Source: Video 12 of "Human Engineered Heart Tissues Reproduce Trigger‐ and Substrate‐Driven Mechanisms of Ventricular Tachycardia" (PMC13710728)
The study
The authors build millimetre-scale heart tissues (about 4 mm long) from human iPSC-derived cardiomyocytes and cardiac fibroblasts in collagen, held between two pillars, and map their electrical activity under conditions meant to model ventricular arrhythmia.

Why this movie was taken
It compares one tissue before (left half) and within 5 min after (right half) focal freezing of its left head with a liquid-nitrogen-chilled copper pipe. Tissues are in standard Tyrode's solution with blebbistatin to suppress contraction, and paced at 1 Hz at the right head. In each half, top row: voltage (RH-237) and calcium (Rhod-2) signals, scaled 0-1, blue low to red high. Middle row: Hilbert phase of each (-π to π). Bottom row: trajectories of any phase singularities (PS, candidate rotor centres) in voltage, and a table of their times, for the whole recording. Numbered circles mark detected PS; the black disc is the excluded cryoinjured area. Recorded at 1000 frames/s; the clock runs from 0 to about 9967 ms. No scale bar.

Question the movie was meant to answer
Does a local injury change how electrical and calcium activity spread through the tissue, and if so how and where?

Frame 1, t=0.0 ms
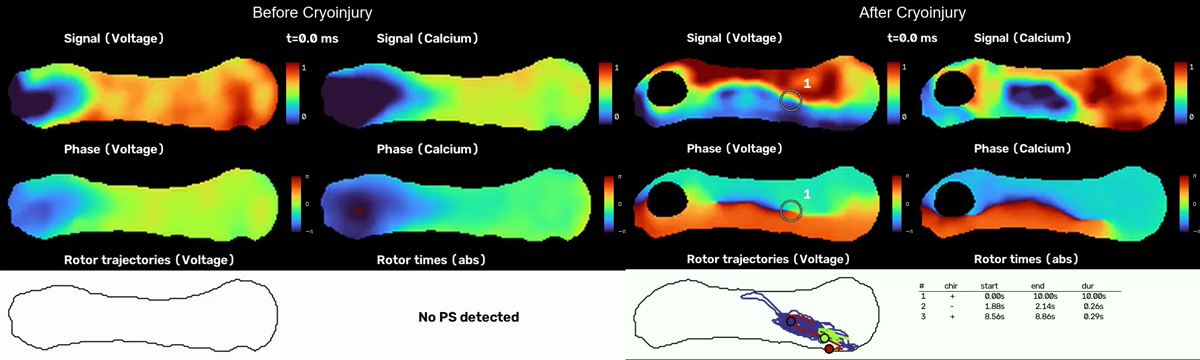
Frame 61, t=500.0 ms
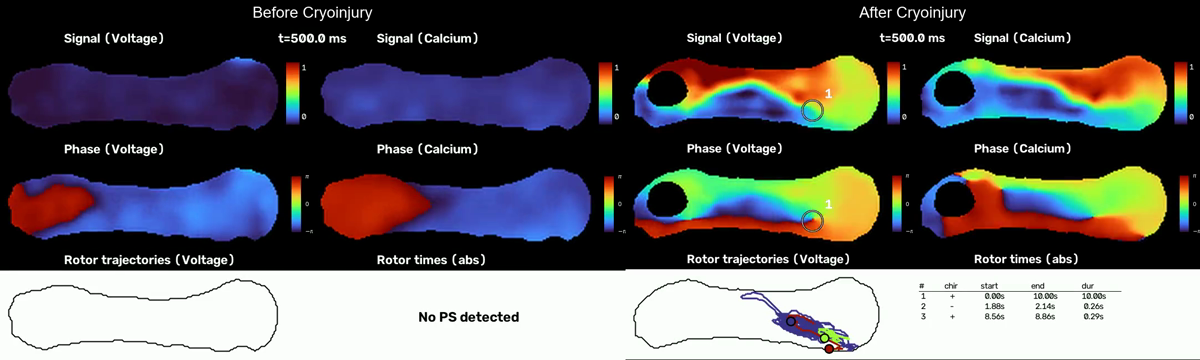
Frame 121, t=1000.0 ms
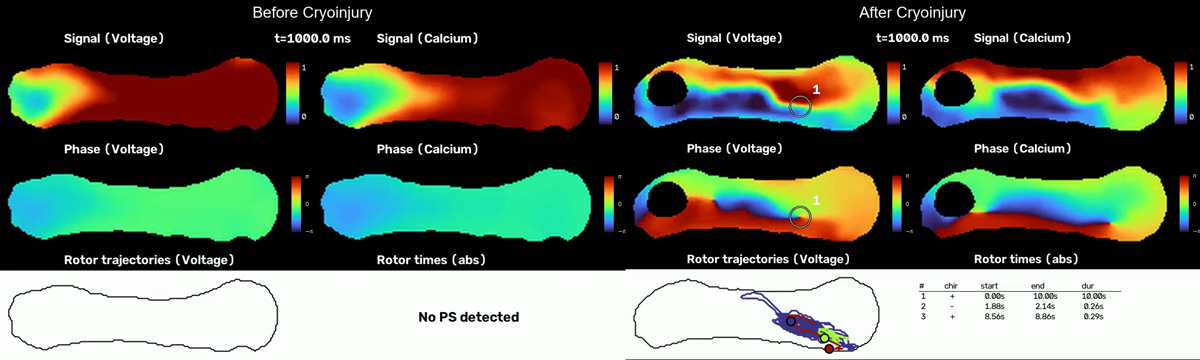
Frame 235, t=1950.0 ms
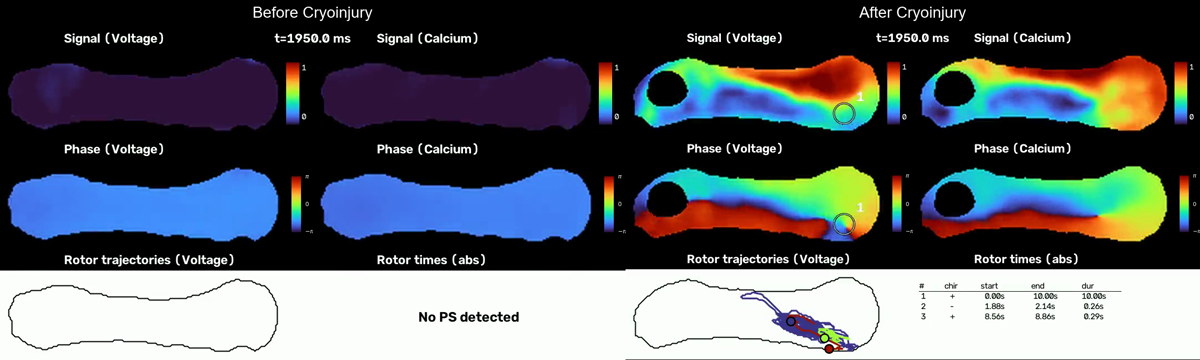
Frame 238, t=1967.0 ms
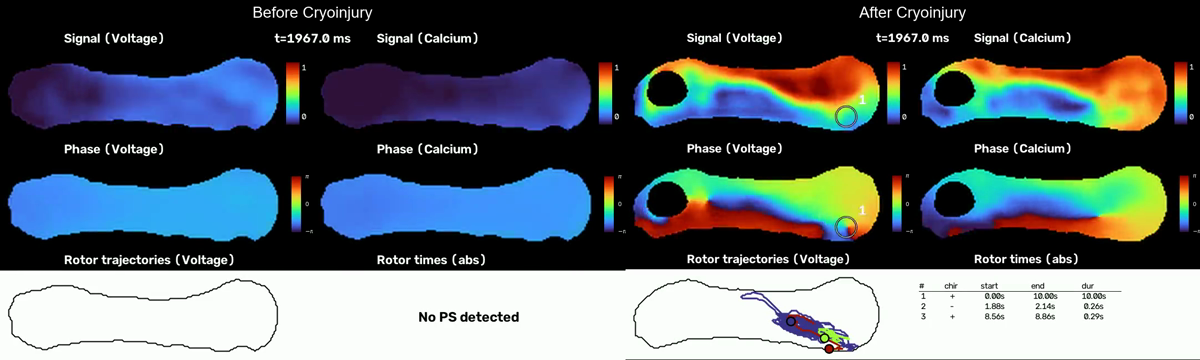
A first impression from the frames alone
Conduction becomes very slow in cells remote from the freeze. After freezing, the first long side takes roughly 85 ms to activate over a stretch that fired within about 13 ms under pacing, although the wave travels in the same direction, from paced head to far head. Crossing the narrow shaft takes about 200 ms. If the tissue is about 4 mm long, a lap of roughly twice that length in 500 ms implies an average of only about 1.6 cm/s (a rough estimate, since there is no scale bar). The slow zone covers most of the tissue, not only the injury border. Possible causes are incomplete recovery at the doubled rate, potassium released from killed cells depolarising neighbours and inactivating sodium channels, or residual cooling. Simple rewarming would be expected to speed the rotation, yet turns lengthen from about 500 to 520 ms. Wide direct capture by the stimulus may make the pre-injury value look too fast.

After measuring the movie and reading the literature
Reentry waves crawl even far from the freeze
In three of three small human heart tissues with sustained circulating waves after one end was frozen, the wave crossed the unfrozen shaft at about 0.7 to 1.5 cm/s, roughly ten times slower than before freezing; the cause is untested, and similar slow circulating waves are already published for uninjured human stem-cell heart rings.

What cannot be tested comes first: no movie opened shows a frozen tissue regularly paced at 1 Hz, the same tissue paced at 2 Hz, or a sham. The slowing is seen; its cause is not.

In the main movie one wave circles most of the tissue outline slowly. Over 18 turns it moves at 1.48 cm/s along the top shaft, 1.24 along the bottom, 1.51 in the right head, farthest from the lesion, and about 1.0 in a central tongue. Before freezing, 1.3 mm of shaft took 6-10 ms, 13-23 cm/s; afterwards about 91 ms. Upstrokes slowed several-fold, under the same filtering. A slow shaft is found in 3 of 3 cryo tissues, a slow paced head in 2 of 3; VideoS8a's right side could not be resolved.

It is not slow everywhere. A stretch of the lower left edge fires within 8 ms, and part of the top shaft fires before the neck beside it, a jump rather than continuous travel. Calcium along the top shaft drifts to 2.96 cm/s in late turns, unlike voltage. Nor is slowness wholly absent before injury: VideoS8a's left neck and head ran at 1.5-2.5 cm/s.

Two parts of the first reading fail. The '200 ms shaft crossing' is stepped delay across block lines. The turns shift from 498.6 ms, half the pacing interval, to 518.3 ms, perhaps loss of 2:1 locking, so they say nothing about temperature.

Steady rate alone is unlikely: healthy tissues conduct at 27.6 cm/s at 500 ms and about 12 at 333 ms. Potassium and cold are poor candidates at 4 mm in a warmed, perfused chamber (inference). Reentry itself is the likeliest cause: a 500 ms turn in 4 mm needs about 1.6 cm/s, and these tissues were picked for long rotors. Uninjured iPSC rings run reentry at ~2 cm/s and exceed 10 after it stops (PMC7070090); unfrozen aLQTS tissue reaches 0.7-1.6. Against incomplete recovery as the full account, signal duration shortened at two sites and lengthened at one.

The text read gives no conduction velocity after cryoinjury; Figure 8 could not be opened. What is left as new is the paired slowing beyond the lesion within minutes of freezing. Ending reentry, then pacing at 1 Hz beside a sham, would decide: recovery points to reentry, persistence to injury or handling.

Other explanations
(1) Steady rate alone: 0.05. Against: healthy tissues at 500 and 333 ms are about 8-18 times faster. Same tissue at 2 Hz not shown.
(2) Tissue-wide loss of excitability from the freeze or handling (ischaemia, dye or light toxicity, injury current), independent of reentry: 0.30. For: slow upstrokes in the right head of the main movie; in VideoS8a slow left-shaft spread (111->267 ms over ~0.9 mm) precedes the first counted PS at 1.19 s, though already during fast activity; NaV1.5-knockout layers at 2.1-2.7 cm/s show weak sodium current would suffice. Against: in the main movie the right head (1.51) is as slow as the top shaft (1.48), with no clear gradient from the lesion; but this is one tissue and plane fits do not give the same ranking. No paced post-injury beats, no sham.
(3) Potassium from killed cells: 0.03. Inference: diffusion over 4 mm takes of the order of an hour, and perfusion dilutes it. Possible near the border.
(4) Residual cooling: 0.05. Inference: about a minute to equilibrate; stage and perfusate held at 37 C; temperature of these recordings not reported. The 500->520 ms change is no thermometer.
(5) Display or filter artefact: 0.02. Against: same pipeline before and after, voltage and calcium mostly agree.

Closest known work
Nearest: PMC7070090 (opened): uninjured 3D hiPSC-cardiomyocyte rings; reentrant waves ~2 cm/s at 2-4 Hz; two-wave rings exceed 10 cm/s after the waves stop; authors suggest high frequency as cause. Same: slow reentry, faster otherwise. Left as new: minutes after a focal freeze, in paired before/after tissues (3), in both voltage and calcium (compared in one).
PMC7031392 (opened): ring model; wave speed from APD and CV restitution; no injury.
PMC6946709 (opened): atrial ring EHTs with slow CV (4.1 cm/s) sustain reentry, ventricular ones (21.4 cm/s) seldom do; wavelength argument; no injury.
PMC8387439 (opened): NaV1.5-knockout layers 2.1-2.7 cm/s versus 9-13; not reentry.
PMC13710728 (source, opened): aLQTS slowing without freezing.

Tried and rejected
Plane-fit velocities: median 0.93 cm/s, range of regional medians 0.75-3.1; windows near block lines contaminate them and the script failed before finishing, so path fits per turn were used. First masks for the other cryo movies cut off the tissue top, redone. Rejected: 200 ms shaft crossing as conduction; gradual turn lengthening as a temperature signal; 'slow everywhere' (two exceptions in the main movie). 2:1 locking is suggestive only. Literature searches for remote slowing soon after cryoinjury found nothing closer. The aLQTS movies were not opened (limit of five; four used on cryo and paced controls), so that slowing is from the text.

